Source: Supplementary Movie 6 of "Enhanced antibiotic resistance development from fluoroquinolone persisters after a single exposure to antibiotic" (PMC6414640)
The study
The authors treat stationary-phase E. coli MG1655 with the fluoroquinolone ofloxacin, which corrupts DNA topoisomerases, remove the drug, and follow cells by time-lapse microscopy on fresh medium. They study persisters (rare non-mutant cells that survive treatment), asking about DNA damage, the SOS response and later antibiotic resistance.

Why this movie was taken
It is the no-drug control for the ΔrecA strain, which lacks RecA, a protein needed for SOS induction and homologous recombination. These cells were not given ofloxacin; they come from a stationary-phase culture and are placed on LB agar with kanamycin, which retains the plasmid. The plasmid carries PrecA-gfp, so green reports activity of the recA promoter, used as a readout of SOS response and DNA damage. Single field: phase contrast (grey, cells dark) overlaid with GFP (green). Images were taken every 12 min, 35 frames; no clock or scale bar is visible in the frames supplied.

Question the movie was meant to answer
Without antibiotic, how do cells lacking RecA behave on fresh medium in growth, division, cell length and reporter fluorescence?

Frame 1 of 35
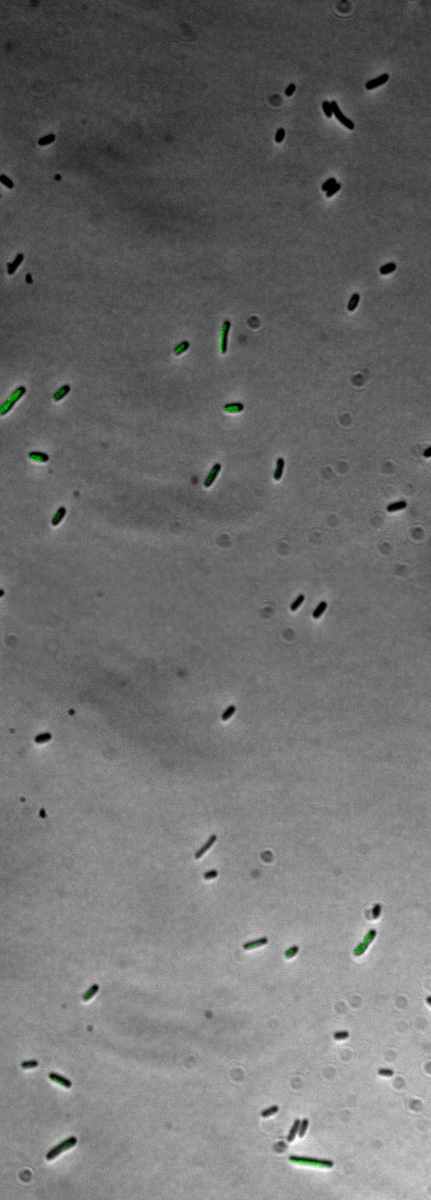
These are single *E. coli* cells lacking RecA, just moved from a spent stationary-phase culture onto fresh LB agar. In wild-type cells, RecA coats single-stranded DNA exposed at breaks or stalled forks. The filament makes the LexA repressor cleave itself, switching on SOS genes, including recA, and RecA also pairs broken DNA with an intact copy for repair. Without it, LexA should stay intact and broken chromosomes cannot be mended by recombination. PrecA-gfp should therefore report mainly leaky promoter activity, plasmid dosage and inherited stable GFP, rather than SOS induction. With no ofloxacin given, the movie asks how well these cells resume growth and division when the only DNA damage is what arises spontaneously.

The population still looks as stationary phase left it: most cells are short, compact rods, typical of cells that divide as growth slows, and none has founded a microcolony. A few are longer, perhaps from delayed division, and one bright cell has a slight waist that may be a division site. GFP differs widely, clear in a minority and faint or undetectable in many, so the cells start with unequal reporter content, probably through differences in plasmid copy number or past expression. One frame cannot show which cells are viable.

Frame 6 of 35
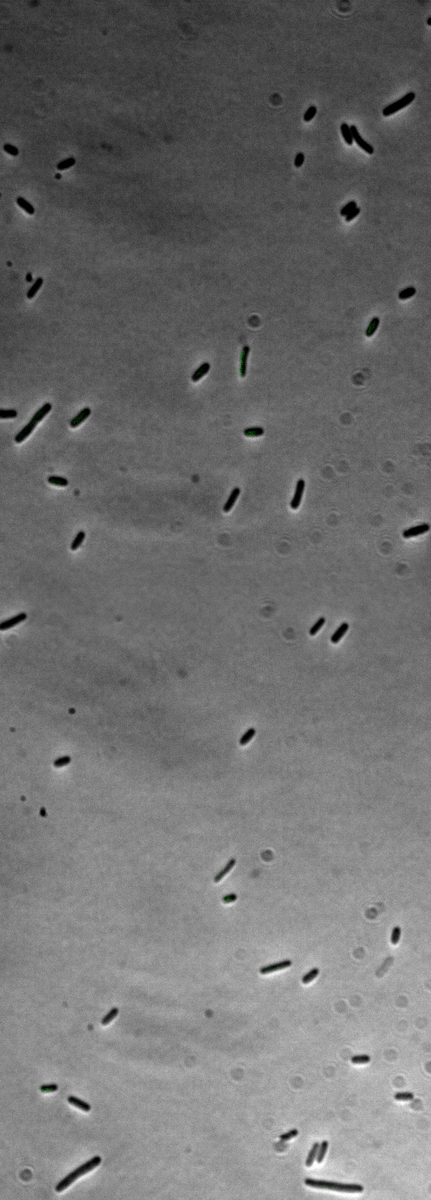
Over this first hour, many cells leave lag and resume building envelope and cytoplasm, but unevenly. Several rods lengthen clearly, one developing a mid-cell constriction, while others remain short. I see no clear completed division or microcolony, so mass growth is leading division, as usual when nutrients return.

One brightly fluorescent, slightly waisted cell dies abruptly about 36–48 minutes in. It loses its GFP and becomes a pale, rod-shaped ghost, so its envelope probably ruptured and released cytoplasm while the wall kept its shape. Without ofloxacin, spontaneous unrepaired DNA damage is a plausible cause, but an envelope defect exposed by regrowth could do the same.

PrecA-gfp signal fades in most initially bright cells, giving no sign of widespread SOS induction. Growth dilutes inherited GFP, but the drop exceeds the elongation and also affects short cells, so photobleaching probably contributes. A few short cells brighten slightly, perhaps from basal expression without dilution.

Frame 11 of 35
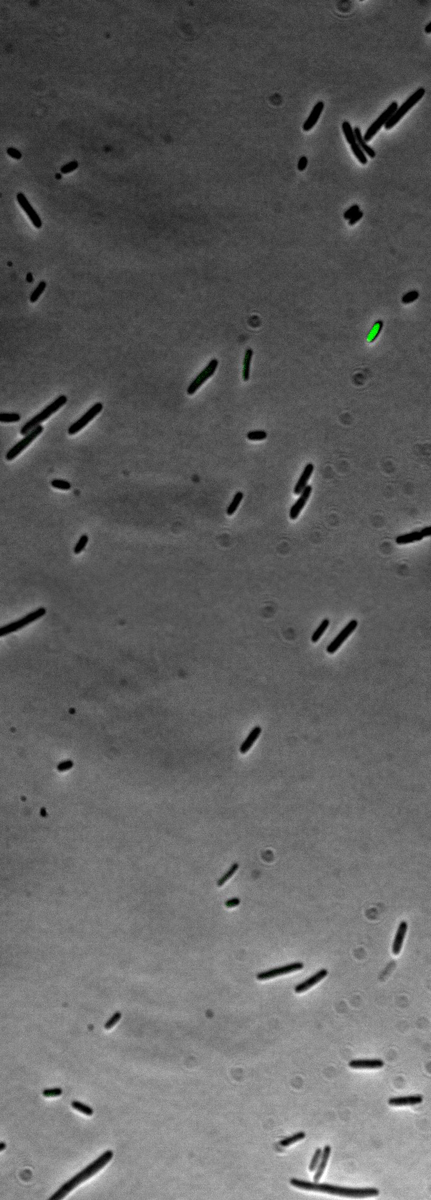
The growing fraction of ΔrecA cells now leaves lag and completes its first divisions. Three rods split between about 84 and 120 minutes, including the one already constricted, and their daughters slide alongside each other as they elongate. Other growing cells roughly double in length over the hour without dividing, and a few already long rods keep extending. Division therefore still trails growth, perhaps because chromosome replication or segregation is incomplete.

Many short cells barely change, so the population is splitting into growers and non-growers. Some may be in long lag, others inviable, as is common in recA cultures, where broken chromosomes are not repaired.

One short cell brightens steadily from about 72 minutes while elongating only slightly. It must still be transcribing and translating, and weak dilution lets GFP build up. Classical SOS induction needs RecA, so higher plasmid copy number or RecA-independent promoter activity is likelier. Most neighbours stay dim, so this is not a population response.

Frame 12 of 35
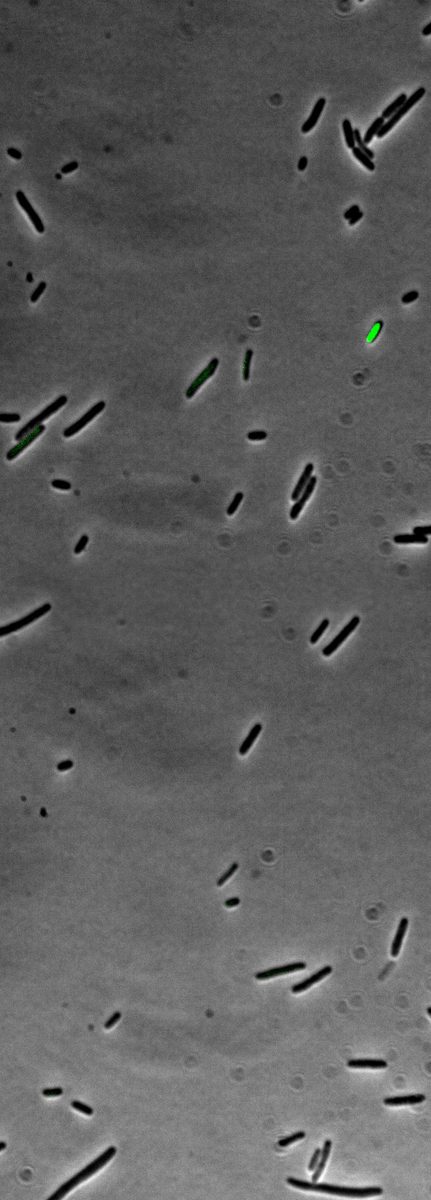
The growing ΔrecA cells are now catching up on division. In the largest cluster, two long rods appear to split in this 12-minute step, and a constricted cell at the field's edge resolves into two daughters that begin sliding past each other. Chromosome segregation and septation therefore work in these cells without RecA. Rods that have not yet divided lengthen by roughly 10–20%, a steady gain in mass, while most short cells remain unchanged. Non-growers are thus falling further behind, and the earlier ghost does not recover.

PrecA-gfp rises in a growing rod that was nearly dark, and its elongating neighbour stays dim. A second rod brightens modestly. Signal rising despite dilution points to new GFP synthesis, though the apparent suddenness may partly reflect crossing the display threshold. Because classical SOS induction needs RecA, differences in plasmid copy number or basal promoter activity are likelier causes. The reporter cannot tell whether these cells carry DNA damage.

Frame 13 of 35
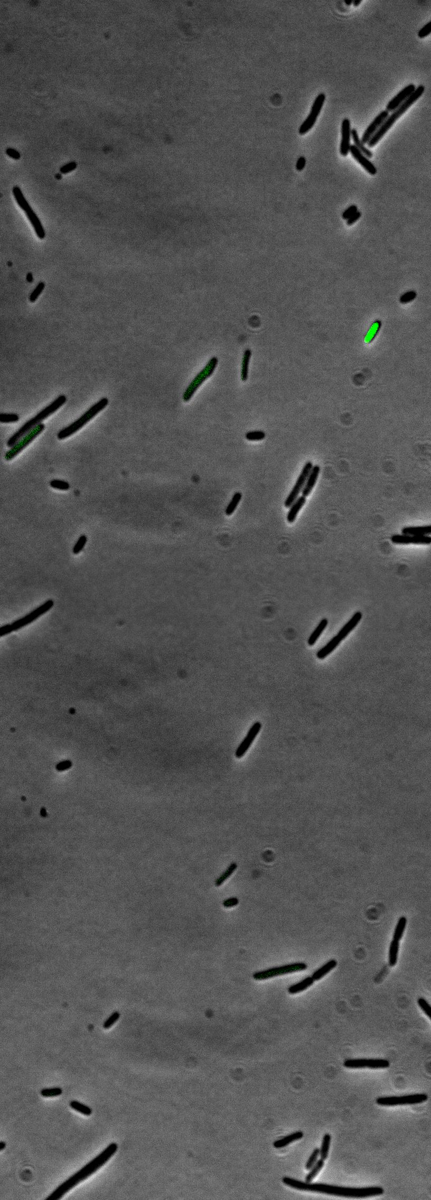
Septation is spreading through the growing ΔrecA cells. One rod pinches deeply at mid-cell and its halves kink apart, a second constricts at its middle, and a third shows the first slight notch. In the central pair, one rod now also reads as two cells. Such near-mid-cell sites suggest that FtsZ ring placement, and probably chromosome segregation, work without RecA in these cells. The growers beside them lengthen by about 15–20% in 12 minutes, a doubling time near an hour or slightly less, while most short cells still do not grow.

A pale ghost stays inert, pole to pole with one constricting rod. They may be sisters with opposite fates, but I cannot confirm that lineage.

PrecA-gfp rises slightly in the few rods already expressing it. One of these lengthens only about 5–10% and shows no clear constriction, so slower dilution may help its GFP accumulate. Its newly dividing neighbours remain dark, so the reporter does not follow division.

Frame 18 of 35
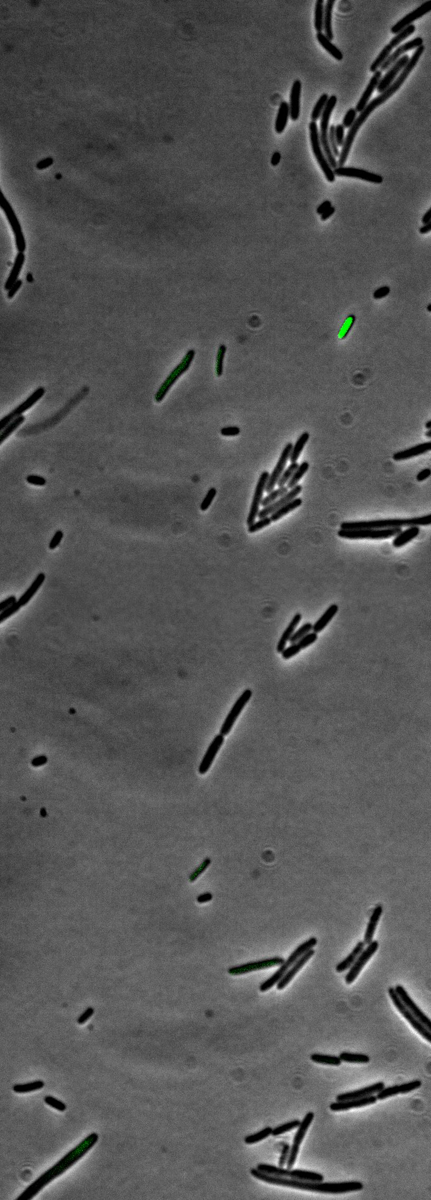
Spontaneous failure is now visible in a vigorous ΔrecA grower. One rod that was nearly dark elongates without dividing, bends and builds up PrecA-gfp from about 156 to 192 minutes. By 204 minutes it is a pale ghost with no GFP, so its envelope ruptured within one 12-minute step and released its cytoplasm. The rise needed new GFP synthesis, since growth was diluting it. Without RecA this should not be classical SOS. My guess is that RecBCD degraded an unrepaired chromosome, depleting LexA while the plasmid promoter stayed active, but a plasmid copy-number change could also explain it.

A long filament near the field's edge shows patchy GFP from about 180 minutes. Another, which lengthened severalfold undivided and pushed aside the inert cells at its tips, cuts a single rod from one end by 204 minutes, so filamentation does not rule out septation. Whether either piece can grow is not yet clear. Many other growers divide normally, and the central group now packs about eight or nine dark cells side by side. Most short cells remain inert. The brightest one persists without growing, so strong fluorescence does not by itself predict imminent lysis.

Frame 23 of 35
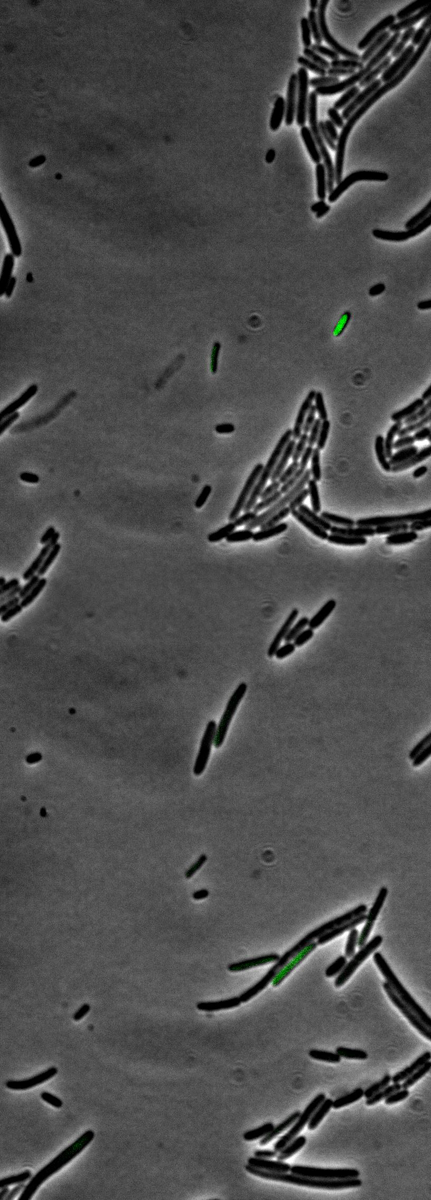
The ΔrecA lineages are diverging further. Fast ones now build microcolonies: the central group grows about 2.7-fold in area over the hour, a doubling time near 42 minutes, and presses against neighbouring rods, whose long cells split into shorter ones. These lineages evidently pass through several rounds of replication, segregation and septation without RecA.

Other lineages stall after dividing. One small five-cell cluster enlarges only about 10%, one separated pair gains about a third, mostly in the first 36 minutes, and then nearly stops, and a second pair of short daughters near the lower groups barely changes. The rod that the filament cut off does not lengthen, so completing a division does not secure further growth. Failure to repair a broken chromosome is a plausible cause. Conversely, one short cell near the patchy filament nearly doubles its length, so some cells were only in long lag.

Another PrecA-gfp-positive rod becomes a ghost between about 216 and 228 minutes, again an abrupt lysis. A growing rod in the lower group brightens from about 228 minutes beside a dark neighbour, implying new GFP synthesis in that cell alone. One member of the separated pair starts to gain faint signal from about 252 minutes. Yet the brightest short cell persists, and the patchy filament dims without obvious extension, so reporter level still does not determine fate.

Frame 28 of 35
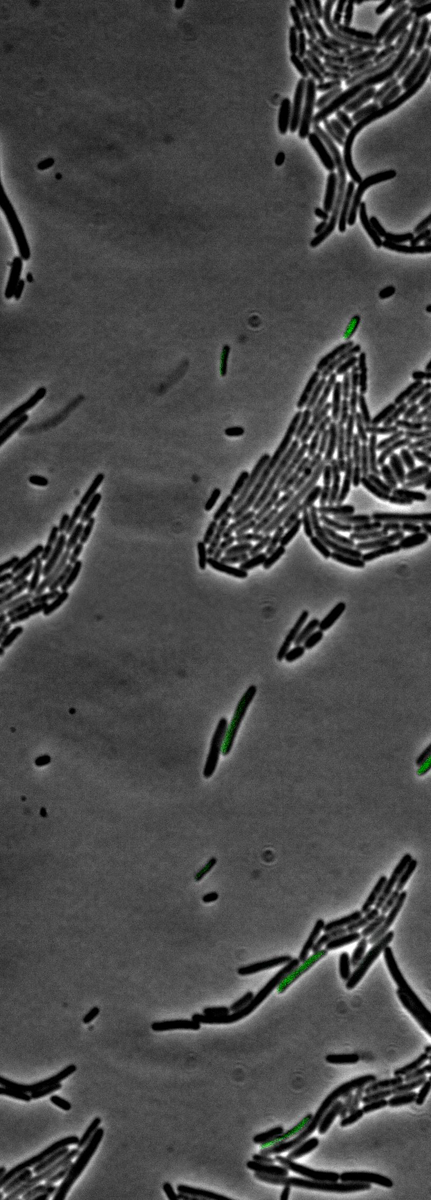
The lineages that kept dividing now dominate the visible biomass. The central microcolony grows about 2.4-fold in 60 minutes, a doubling time near 47 minutes that is close to its pace in the previous hour, and meets its expanding neighbour at about 312 minutes. Its cells stay mostly short and without visible PrecA-gfp, so replication, segregation and septation keep pace with growth for several generations without RecA. Growth pressure aligns the rods into packed bundles and buckles some at the margins.

A stalled cell now dies. In the short pair near the lower groups, one daughter turns into a pale smear between about 312 and 324 minutes, and its dark sister swings round to lie end to end with the remnant. The dying cell had no visible GFP by then, so lysis does not require a reporter rise, and halted growth can precede rupture by more than an hour.

The stalled five-cell cluster and the separated pair still barely enlarge, and most isolated short cells stay inert. One member of the separated pair gains PrecA-gfp without lengthening, so it still makes protein although net growth has nearly stopped. Another rod in the bottom group and one at the field's edge also brighten from about 300 minutes, while the persistently fluorescent rod in the lower group hardly lengthens. Slow dilution probably helps GFP accumulate in such cells.

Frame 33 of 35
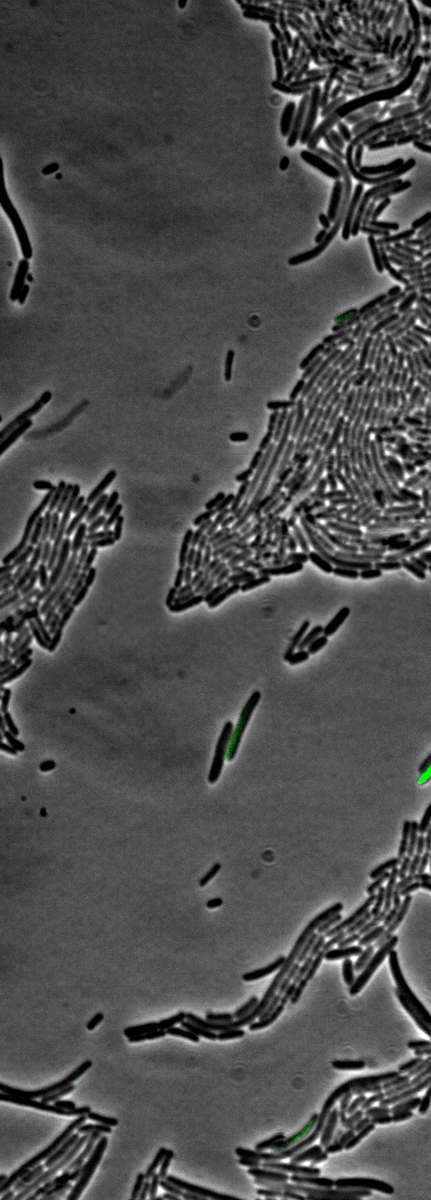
The dividing ΔrecA lineages now behave as colonies rather than as separate cells. The two central microcolonies close the gap between them by about 350–360 minutes and fuse into one packed sheet. From about 350 minutes, dark, disordered patches spread through its interior, while rods at the margin stay flat and aligned. Inner cells have probably been squeezed out of the monolayer to overlap others, as growth pressure does in wild-type *E. coli* colonies on agar. Expansion also sweeps up idle neighbours: the bright short cell at the colony's upper tip is turned and pressed against its flank without growing.

Deaths continue among cells that have stopped growing. In the stalled five-cell cluster, the slimmest rod loses part of its dark body between about 360 and 372 minutes, leaving short dark stubs, so its envelope has probably failed. The PrecA-gfp-positive rod in the lower group loses its signal between about 336 and 348 minutes. Lysis is likely, given the earlier abrupt losses, but crowding hides any clear ghost. A cell at the field's edge brightens further, whereas several short non-growers dim without lengthening, so photobleaching or reduced synthesis, not dilution, probably explains their loss. The rest of the cluster and the separated pair remain stalled.

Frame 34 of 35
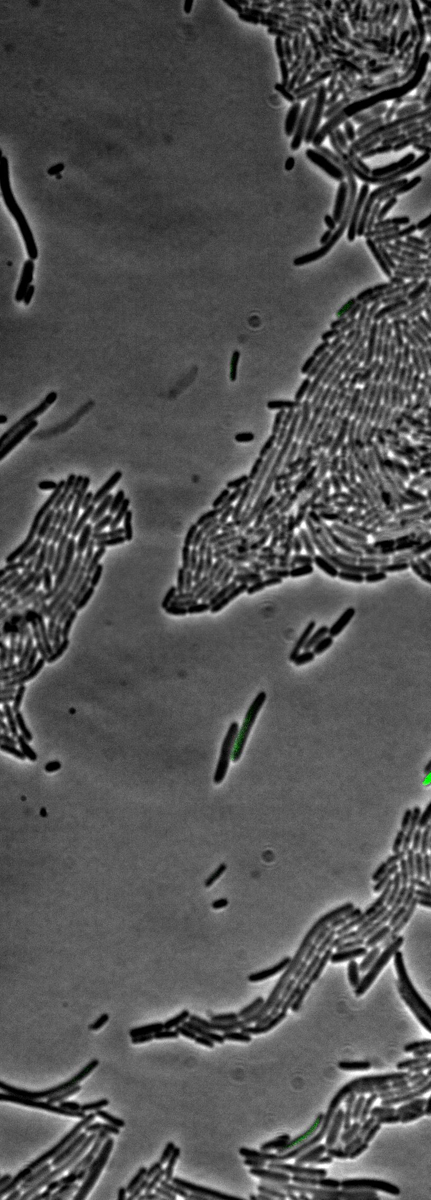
Over this 12-minute step growth and arrest continue side by side, now within the same ΔrecA groups. In the lower group, rods packed in the ribbon still grow and slide along one another toward its tail. Several rods at its flank, including the two that meet in a V, do not measurably lengthen. Since they touch the growers and share the same agar, local starvation is an unlikely cause. These rods are probably descendants that stalled after an unrepaired chromosome break, but I cannot trace their ancestry or see their DNA.

The central colony pushes its tip slightly outward. The dark, disordered patch already present in the smaller colony across the gap widens, so its cells are probably starting to overlap as well.

PrecA-gfp weakens slightly in the stalled pair's positive member and in the non-growing cell on the colony flank. Dilution cannot explain this, but several positive cells dim together as the phase image brightens across the field, so a focus or exposure change is the simplest reading. I see no new lysis.

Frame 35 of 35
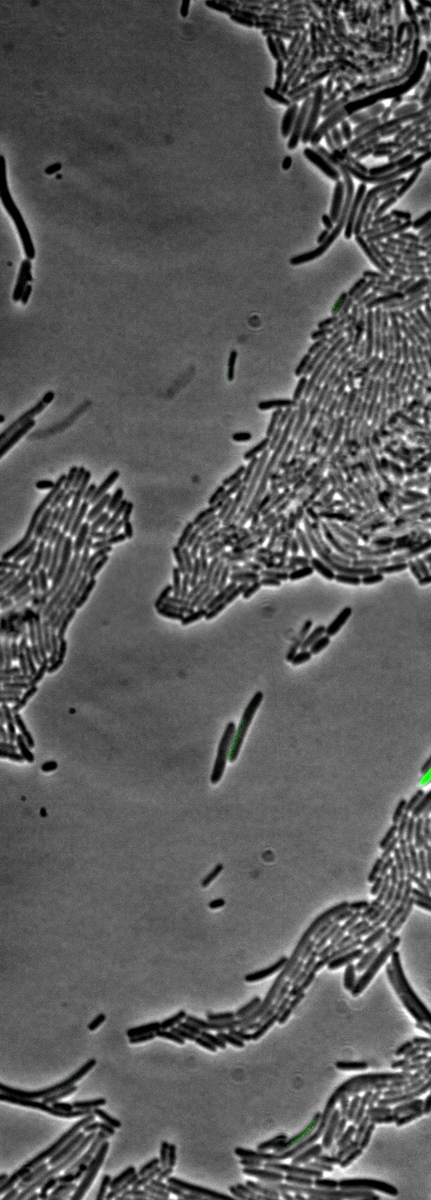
The healthy ΔrecA lineages are still growing at the end of the movie, about 408 minutes in, but the central colony expands unevenly. Its tip advances by roughly a cell width and the rods there splay apart, while a row of dark rods along the lower margin hardly lengthens. Force from growth behind the tip probably pushes it outward. Disordered patches persist and rearrange inside, consistent with continued overlap of cells.

The isolated short cells and the separated pair still do not grow, and the collapsed rod in the stalled cluster is reduced to pale material between dark stubs. PrecA-gfp dims again in the pair's positive member and the flank cell, but the phase image brightens further and even inert cells and old ghosts lose contrast alike. This second drop is therefore not evidence of reduced promoter activity, and the fainter ghosts need not have lost more content. The edge cell looks larger partly because drift brings more of it into view.

Without ofloxacin, then, many ΔrecA cells divide repeatedly with little reporter signal, while others stall, filament or lyse. Spontaneous unrepaired DNA damage plausibly explains much of this, but the movie shows neither damage nor wild-type cells for comparison.

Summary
RecA triggers SOS by promoting LexA cleavage and repairs broken chromosomes by recombination. These cells lack both functions. After leaving stationary phase, a fraction of them lengthened during the first hour and then divided from about 84–120 minutes. Septation became common by 132–144 minutes. By 204 minutes some rods had formed small aligned groups, and by 384 minutes these were crowded microcolonies, two of which had fused at about 350–360 minutes. Growth pressure packed the rods into bundles and probably pushed inner cells over one another.

Other cells failed. Roughly 40% of the founders that could be followed (16 of 39) had barely enlarged by 144 minutes, many short cells stayed inert to 408 minutes, and some lineages stalled after one or two divisions. A few cells became long filaments; one cut off a single rod that never lengthened. Four cells clearly became pale ghosts, at about 36–48, 192–204, 216–228 and 312–324 minutes, and two more probably lysed at about 336–348 and 360–372 minutes. Unrepaired spontaneous chromosome damage plausibly explains many failures, but DNA was not imaged. Inherited PrecA-gfp signal mostly faded early, and later rises were confined to scattered cells.

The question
Without ofloxacin, ΔrecA cells behave heterogeneously. Many grow and divide repeatedly, mostly as short or moderate-length rods with little visible reporter signal (frames 18, 33 and 35). A minority filament, stall or lyse, and many short cells never visibly grow (frames 1 to 35). Fluorescence rises only in individual cells, such as the short cell in frame 12 and one member of the stalled pair in frame 28, so there is no population-wide induction. In the study's untreated wild-type movie (Supplementary Movie 3), by contrast, nearly all founders are in dividing groups by about 108 minutes and I found no lysis, although a few fluorescent slow cells occur there too. The inert and lysing fractions therefore probably reflect the loss of RecA more than the culture conditions, but that rests on one field of each strain.

The movie answers clearly for the qualitative range of behaviours, but only partly overall. Inert cells may be dead or dormant, crowding and drift hide lineages, photobleaching early and a field-wide brightness change at the end complicate fluorescence, and this is one field. Low signal cannot exclude DNA damage, because SOS induction needs RecA.

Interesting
Related cells stall together. Both members of the separated pair, both daughters of a second pair and the four descendants of one founder in the five-cell cluster stop enlarging while other lineages thrive; the fifth cluster member came from a neighbouring founder. This suggests an inherited defect, such as damaged chromosomes or, in dark cells, plasmid loss under kanamycin. The stall is clear but its cause is not. Lineage tracking with a DNA label and a plasmid label, with and without kanamycin, would test this.

Three of the four clear ghosts came from reporter-positive cells, and two of those gained new signal after their inherited GFP had faded, one of them steeply until it burst. The fourth was a stalled cell with no visible signal when it lysed. RecA-independent promoter derepression, perhaps through LexA loss or plasmid copy-number change, might accompany some deaths but is not required. Confidence is low, since deaths are few and other positive cells survived. A constitutive reporter on the same plasmid, a LexA fusion and a membrane-integrity dye would help.

Once growing, the best lineage keeps a nearly constant pace: the central one doubles in area about every 40–50 minutes from the second hour to 324 minutes. The population's failures thus coexist with lineages that grow steadily for several generations, as expected if damage strikes individual cells at random. Confidence is moderate; single-cell growth and death rates in many fields, beside wild type, would test this.

